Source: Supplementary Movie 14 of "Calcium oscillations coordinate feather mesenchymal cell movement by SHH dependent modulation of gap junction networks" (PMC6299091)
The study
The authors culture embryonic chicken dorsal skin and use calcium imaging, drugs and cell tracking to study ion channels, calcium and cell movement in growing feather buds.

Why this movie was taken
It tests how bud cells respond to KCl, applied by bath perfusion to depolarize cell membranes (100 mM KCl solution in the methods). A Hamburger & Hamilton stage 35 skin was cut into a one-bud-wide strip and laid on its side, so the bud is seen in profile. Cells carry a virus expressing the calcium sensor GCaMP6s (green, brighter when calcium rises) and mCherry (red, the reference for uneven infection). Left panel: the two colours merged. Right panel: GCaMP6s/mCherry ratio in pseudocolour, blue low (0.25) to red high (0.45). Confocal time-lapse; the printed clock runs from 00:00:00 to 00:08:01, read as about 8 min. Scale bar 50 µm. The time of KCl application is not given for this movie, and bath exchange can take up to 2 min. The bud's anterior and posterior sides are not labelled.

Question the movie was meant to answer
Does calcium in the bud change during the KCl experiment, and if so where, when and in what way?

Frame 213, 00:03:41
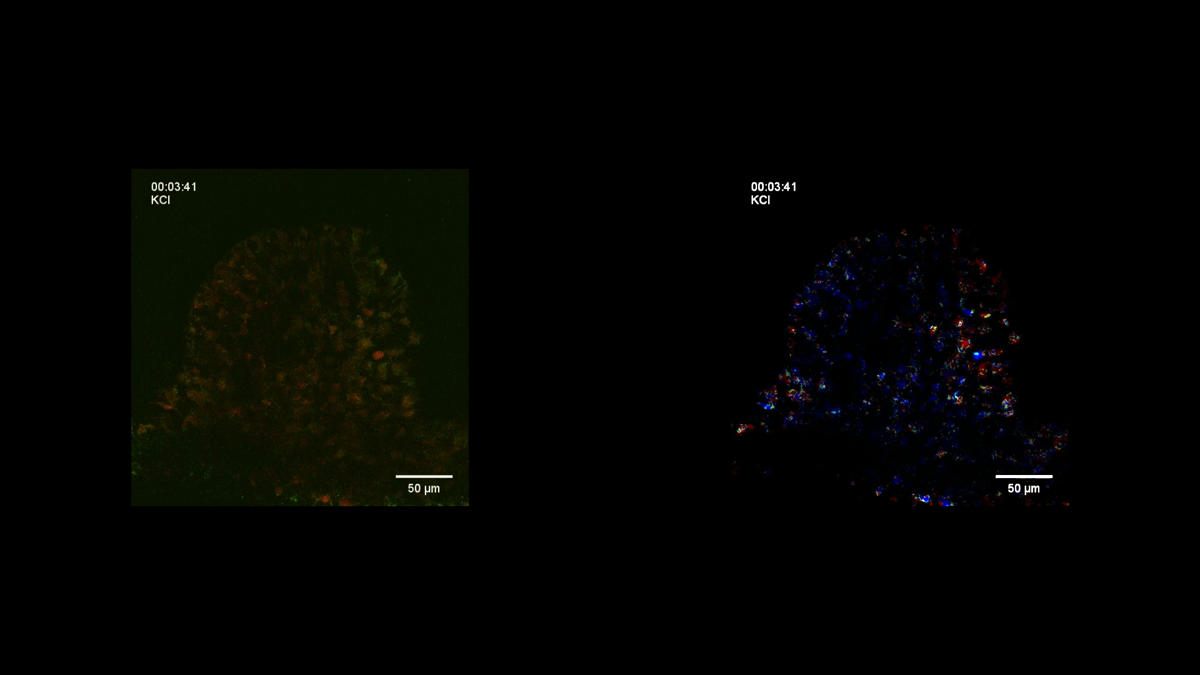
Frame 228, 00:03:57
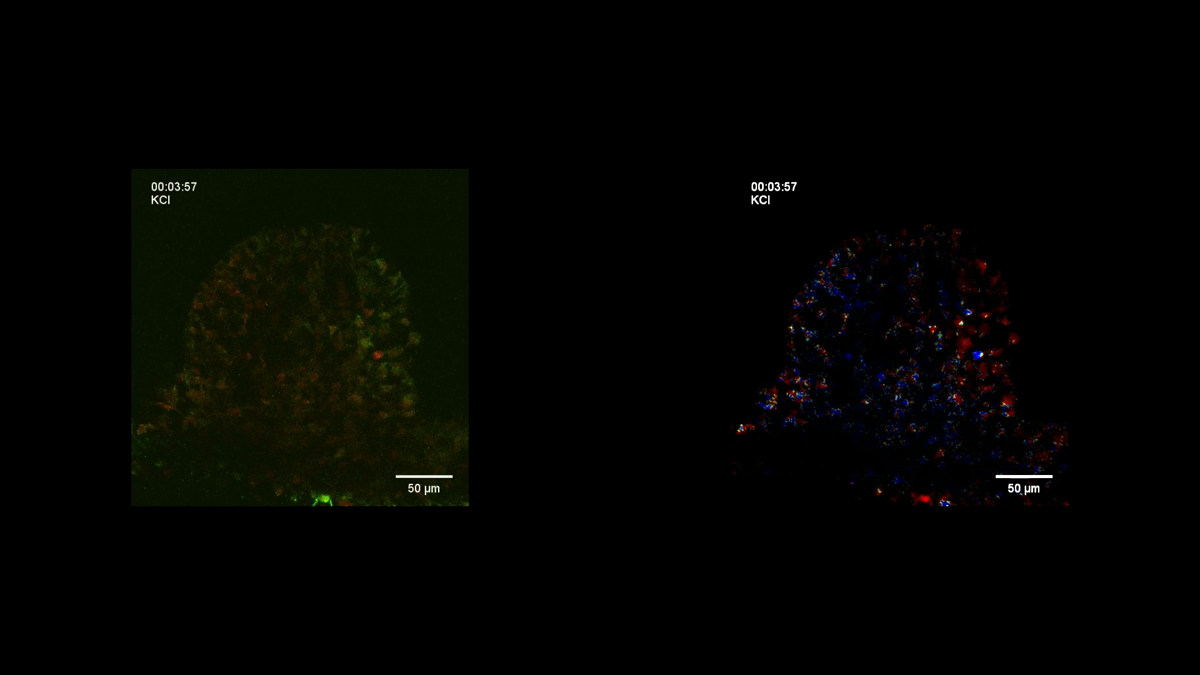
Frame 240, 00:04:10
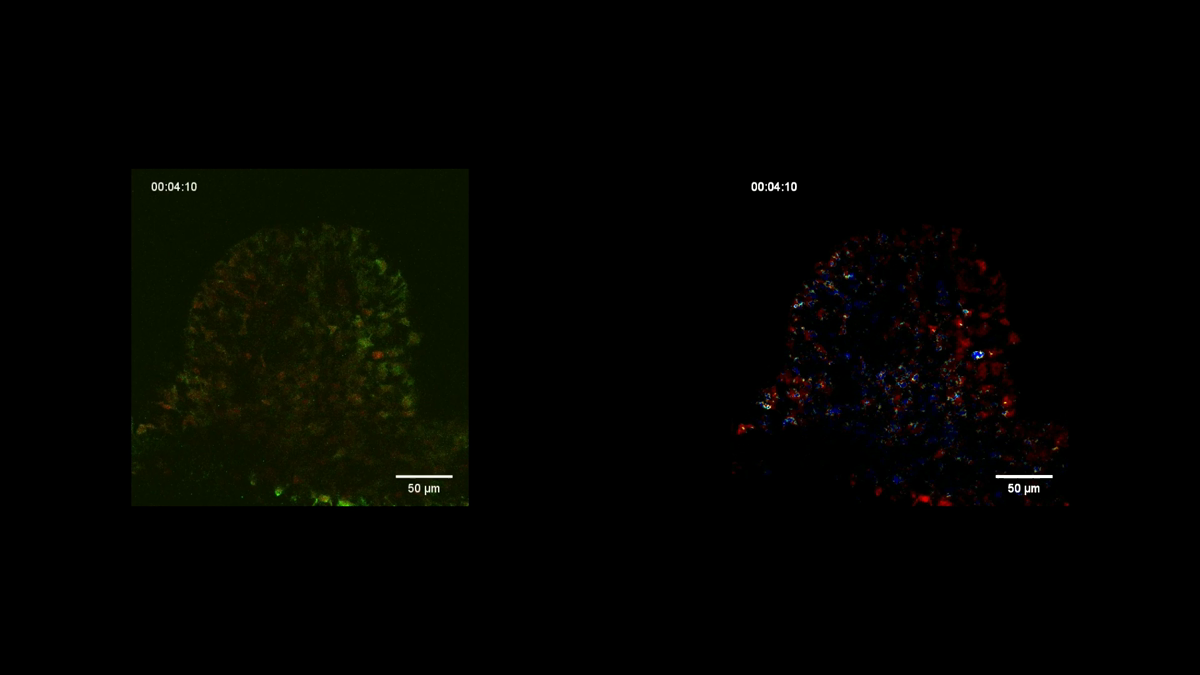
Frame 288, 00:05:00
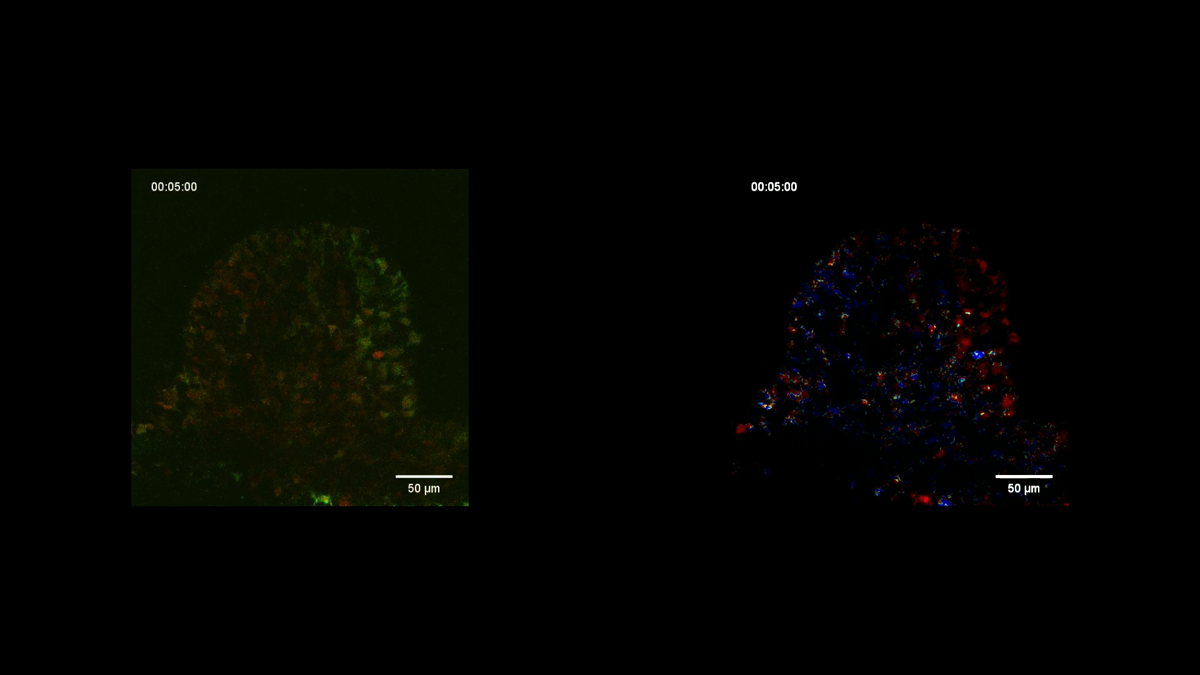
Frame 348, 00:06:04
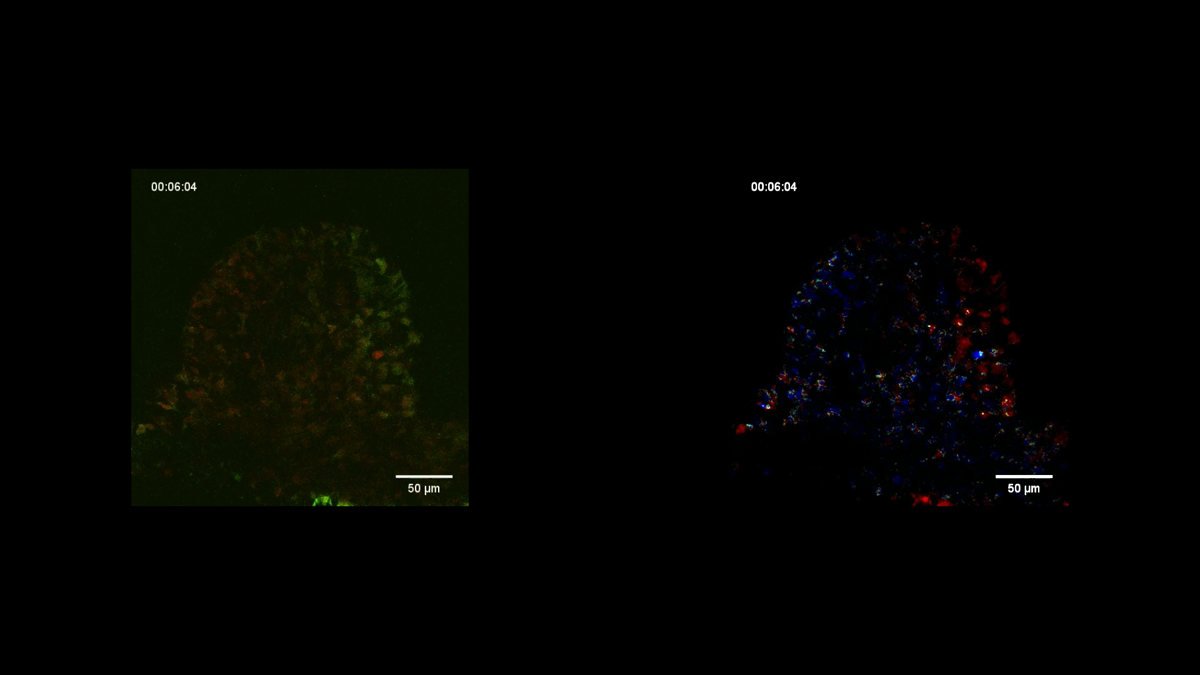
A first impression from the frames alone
One flank answers depolarization more strongly than the rest of the bud. Seen: after the KCl label, GCaMP6s brightens across the dome but most along one flank. The pooled estimates in the notes put the peak near 4.3 times the pre-response ratio there, 4.0 in the core and 2.7 in the opposite flank. Because all regions rise and turn over close together, late potassium arrival on one side is a poor explanation. Inference: this flank's cells carry more voltage-gated channels, rest nearer to threshold, or are better coupled. The difference from the opposite flank is firmer than the one from the core, and the strip's cut faces or flow direction could still contribute.

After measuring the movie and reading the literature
Potassium raises calcium most on one bud side
When a growing chick feather bud is bathed in potassium, calcium rises across the bud at nearly the same time, but about two to four times more in cells along one side, probably the posterior side, which the authors' own movie legends already report for other buds.

Untested first: no movie I opened reverses the flow, turns the strip over, normalizes each cell with ionomycin or reports voltage. So the cause of the asymmetry is not established, and Movie 5 is a weak case.

What is seen is firm for this bud. After potassium, calcium rises across the dome, but most in the right flank: 35 of 37 right cells exceed the median left cell, 32 of 37 exceed the core median, and right exceeds both in 9 of 9 bands from tip to base. Median rises are 0.95 right, 0.44 core, 0.26 left. mCherry is steady and baseline windows move by at most 0.054. The first reader's fold values should be dropped: core baseline is near zero, and at zero offset the core fold (5.2) exceeds the flank (4.1). The flank leads in absolute rise, not in fold over core.

All regions reach half-rise within 4 s and peak within 7 s, which speaks against late potassium arrival. Right does start 3-6 s earlier and is the strong side in every movie as mounted, so flow is not formally excluded. The authors' own worry is that extra sensor in anterior cells dampens their signal. In Movie 14 the flanks carry equal mCherry, and right exceeds left in 4 of 4 brightness classes.

The pattern is clear in 4 of 5 other movies: three strips and one intact explant after brief cyclopamine, each in 4 of 4 matched classes. In the other explant, Movie 5, raw green is higher on the left, and after matching the flanks nearly agree in the two bright classes. The claim therefore covers strips (4 of 4 with this one) better than explants (1 of 2 strongly).

The biology is the authors' own. Their legends state posterior influx for Movies 1 and 2 and Fig. 2 displays it, without regional quantification. Movie 14's legend says distal; the pixels show the whole flank. Connexin-43 is posterior-distal, and blockers of gap junctions and calcium channels reduce the whole-bud response. Coupling, channel density or both could explain the flank; this is inference, as is calling it posterior.

A possible novelty is a small second rise after washout in 26 of 37 right cells against 4 of 33 left, but only 10 are nominally significant and the strong flank of 0 of 3 other strips shows it. The image of Supplementary Fig. 8a, made from this movie, could not be opened. Overall: real, repeated, already reported; what I add is counting and a brightness-matched check.

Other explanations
1. Sensor amount. The authors told reviewers that mCherry is often higher anteriorly and could dampen anterior signals. For: within each flank, ratio rise falls with mCherry (rho -0.46 left, -0.38 core, -0.56 right, partly built into a ratio); M5 loses most of its gradient after matching. Against: in Movie 14 flank mCherry is equal (19.2 vs 19.1) and right exceeds left in 4 of 4 classes (e.g. 4.0 vs 18.8 in the brightest). About 8% as main cause in Movie 14; matching by red cannot exclude different sensor maturation.
2. Potassium arrival, cut face or flow. Against: half-rises within 4 s, peaks within 7 s in a bath that takes up to 2 min; M37 is an intact explant. For: right starts 3-6 s earlier and decays later; right is the strong side in every movie as mounted. About 10%; needs flow reversal.
3. Focus or optical loss. Against: mCherry equal and stable. About 2%.
4. Tissue layer. Movie 14 lacks the clear unresponsive outer rim of M1-M3, so I cannot prove that flank cells are mesenchymal; unresolved.

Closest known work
Nearest: PMC6299091 (opened, the source): same experiment, posterior influx stated for sister strips. Left as new: only the per-cell count, the brightness-matched comparison and the note that Movie 14's response covers the flank from tip to base, not only distally. PMC11161087 (opened, passages): connexin patterns and asymmetric dye coupling in feather skin; no KCl calcium response in the passages read. PMC8214094 (opened, passages): electric pulses reorient buds with calcium channel involvement; no regional KCl response in those passages. PMC3221679 (opened, passages): KCl calcium transient in chondrogenic culture; no tissue axis. PMC11018282 (abstract only): potassium and calcium in zebrafish fin bud scaling.

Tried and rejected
Fold over baseline (offset-dependent). Late arrival on the weak side (shared rise and peak). Sensor amount as full cause in Movie 14 (matched classes), not rejected for Movie 5. Second rise as a repeatable event (absent in the strong flank of M1-M3). Drift, saturation, repeated frames. Failed scripts: a check. Supplementary Fig. 8 image refused.

